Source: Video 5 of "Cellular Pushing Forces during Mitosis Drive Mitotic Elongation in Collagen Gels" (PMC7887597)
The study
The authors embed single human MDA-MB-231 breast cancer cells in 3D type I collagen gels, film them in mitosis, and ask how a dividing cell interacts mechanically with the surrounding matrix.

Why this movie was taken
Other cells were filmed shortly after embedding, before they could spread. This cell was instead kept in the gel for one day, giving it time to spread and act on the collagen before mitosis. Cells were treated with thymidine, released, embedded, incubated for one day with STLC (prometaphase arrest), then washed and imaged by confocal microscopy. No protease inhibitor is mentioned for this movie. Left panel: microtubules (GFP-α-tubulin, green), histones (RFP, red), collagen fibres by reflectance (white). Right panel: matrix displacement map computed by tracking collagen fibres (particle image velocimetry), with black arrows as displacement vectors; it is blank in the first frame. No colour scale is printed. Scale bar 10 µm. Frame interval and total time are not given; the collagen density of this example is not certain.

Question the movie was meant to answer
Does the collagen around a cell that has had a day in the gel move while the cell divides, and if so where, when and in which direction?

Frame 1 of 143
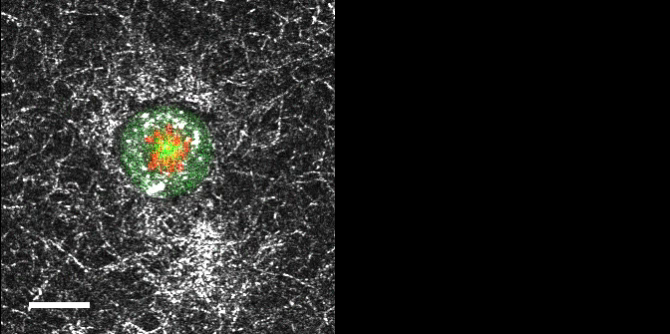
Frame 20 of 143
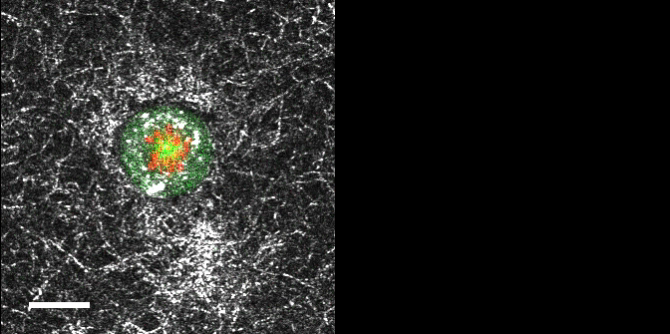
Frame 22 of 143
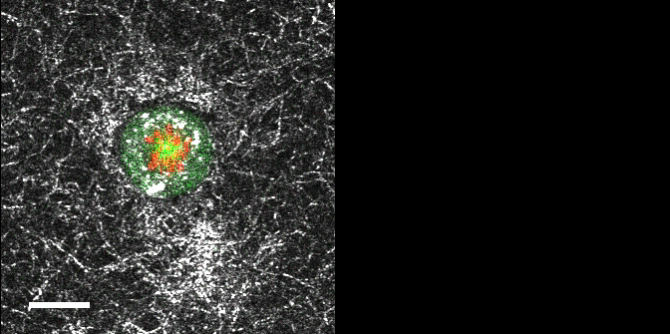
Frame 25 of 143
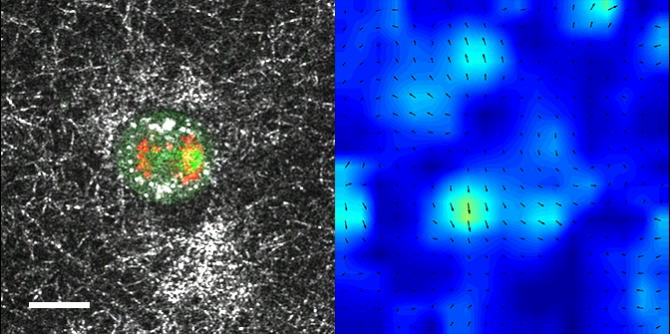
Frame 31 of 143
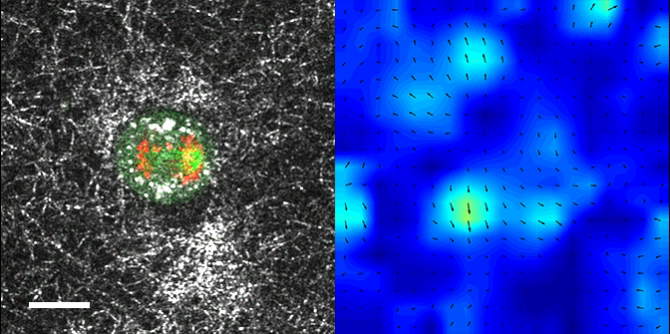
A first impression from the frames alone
The cell's ends advance by micrometres, but collagen ahead of them moves only tenths of a micrometre. Seen: the cell lengthens from about 15 to 22 µm and each end advances roughly 2-4 µm, while fibres near the poles are displaced on average only about 0.2-0.3 µm (earlier notes). The first frame shows no wide gap at these ends that could absorb the difference; the only clear gap is on the upper border. Inference: most of the room for elongation is not made by pushing the in-plane network back. A day in the gel may have left a softened or partly digested shell, fibres may slide past or bend out of the plane, or a thin layer at the cell edge may be compacted below the resolution of the tracking. This would make division here closer to growth into prepared space than to bulk pushing. Image velocimetry with large windows also underestimates steep motion at the edge.

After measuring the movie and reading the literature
Dividing cell outruns the collagen at its ends
As this one cell divides, its two ends advance about 2-4 micrometres while most trackable collagen ahead moves a few tenths of a micrometre, but three freshly embedded cells also outrun their distant collagen, so the movie does not show that the cell grew into space prepared beforehand.

A cell dividing inside a gel must find room at its two ends. The first reader noticed that in this one-day cell the ends advance by micrometres while collagen ahead shifts by tenths, and proposed that the room had been prepared.

What cannot be settled comes first. In the last step the right pole jumps 2 um and matching fails there, and a single plane cannot show fibres leaving it. A cause for the mismatch is therefore untested.

The mismatch itself is largely there, in one cell. The movie holds six distinct images. The cell lengthens from 16.6 to 23.3 um; the right pole advances 3.9 um and the left 2.4 um. Collagen 1-2 um from the left pole moves 0.41 um, falling to 0.16 um at 3.5-5.5 um. At the right pole it moves 0.2-0.4 um until the last step. Synthetic controls show that the tracker would see more; measured motion is about 40-70% of a full-adhesion model.

The interpretation does not follow. The same pattern appears in 4 of 4 other movies, three of them of fresh cells. In Movie 1, fresh, collagen moves 1.9-2.6 um within 2 um of the membrane but 0.1-0.4 um at 3.5-5.5 um, though the innermost values may include cell-rim reflectance. The left shell is denser than the far gel, not empty. The paper's void gallery, which seems to include this cell, marks gaps at the furrow, not the poles. Maximum deformation is alike in fresh, one-day and inhibitor-treated cells, and in one-day cells it falls when myosin or kinesin-5 is inhibited.

One part of my own account failed its test. I expected the published maps to read low because of smoothing; an imitation of the stated pipeline gave 1.6-2.3 um for Movie 1 against a printed 0.73 um. Why the printed values are lower is unexplained.

The paper plots elongation and displacement separately and shows this cell with a 0.62 um scale; I did not find them compared. An earlier study reports small collagen motion in mitosis (PMC4872764). New here is only the profile from the membrane, in five cells.

A weaker lead remains: near-edge motion is 15-23% of pole advance in two one-day cells and 20-55% in three fresh ones. The ranges overlap and gels differ. I judge the finding mostly an ordinary steep fall-off around a pushing cell (about 60%), with some slip or yielding likely.

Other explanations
1) Growth into a softened, digested or prepared shell (first reader), about 15% as main cause. Its needed test, fresh versus one-day cells at matched advance in 3D, cannot be run here. For: the two one-day cells have the lowest shares, 15-23% against 20-55% in three fresh cells; pole motion in Movie 1 is also higher in the PIV imitation. Against: ranges overlap (Movie 3, 20%); the mismatch is in 3 of 3 fresh cells; the inhibitor-treated cell shows it too; the left shell is dense, not empty (1.9x far field); Fig. S5B-C arrows mark voids at the furrow, not at the poles; Fig. 2F finds no difference in maximum deformation (n = 10-19).
2) Fibres slip past, are overrun or leave the plane: about 35% as a contribution. For: bright fibres at the right edge in image 1 are not found as a compacted rim in image 5 (shell 1.26 to 0.88). Against: Movie 1 also loses inner-shell reflectance although collagen tracks outward; one plane cannot decide.
3) Thin compacted layer: about 20% as a contribution. For: left 0.2-1.2 um shell rises 1.07 to 2.12 by image 4. Against: it then falls to 1.66; the edge is nearing already dense collagen; no such rise at the right pole.
4) Outline, focus or rotation artefact: about 10%. Outlines look right by eye and far-field drift is removed; the 0-1 step was left out for its texture change; tilt in the last step cannot be excluded.
5) PIV smoothing as the cause of low map values: not demonstrated; my imitation failed to reproduce it.

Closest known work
PMC7887597 (source, opened): same cell; elongation and displacement given separately. PMC4872764 (opened, passages): HT1080 and MDA-MB-231 in 3D collagen; PIV deformation in mitosis smaller than in interphase or after division, read as minimal matrix interaction. Same: small collagen motion in mitosis. Differs: no comparison with pole advance or profile from the membrane. Left as new: only the profile and the pole-advance comparison, in 5 cells. PMC10131159 and PMC12973349 (not opened; abstract openings): fibre media buckle or soften in compression. Source refs 8 (alginate) and 17 (division into voids left by spreading) not found or opened.

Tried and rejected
PIV-smoothing account: imitation on all 5 movies did not bring Movie 1 down to 0.73 um and varied with settings (this cell, polar maximum 0.60-1.71 um; Movie 6 0.48-1.32 um), so it is withdrawn as a shown cause. On synthetic data 5.5 um unmasked windows did not always underestimate; in small steps they were sometimes higher (0.31 vs 0.24), in the large step lower (0.47 vs 0.61; 0.34 vs 0.46). Direct 1-5 tracking gave 1-2 um near the right pole but failed the misplaced-template null. Mass balance: swept collagen not recovered ahead in Movie 5 (26, 27 swept; +2.5, +4.6) nor in Movie 1 (31, 29; +1.9, -3.4), so not discriminating. First segmentation missed the cell edge; a check returned nothing.

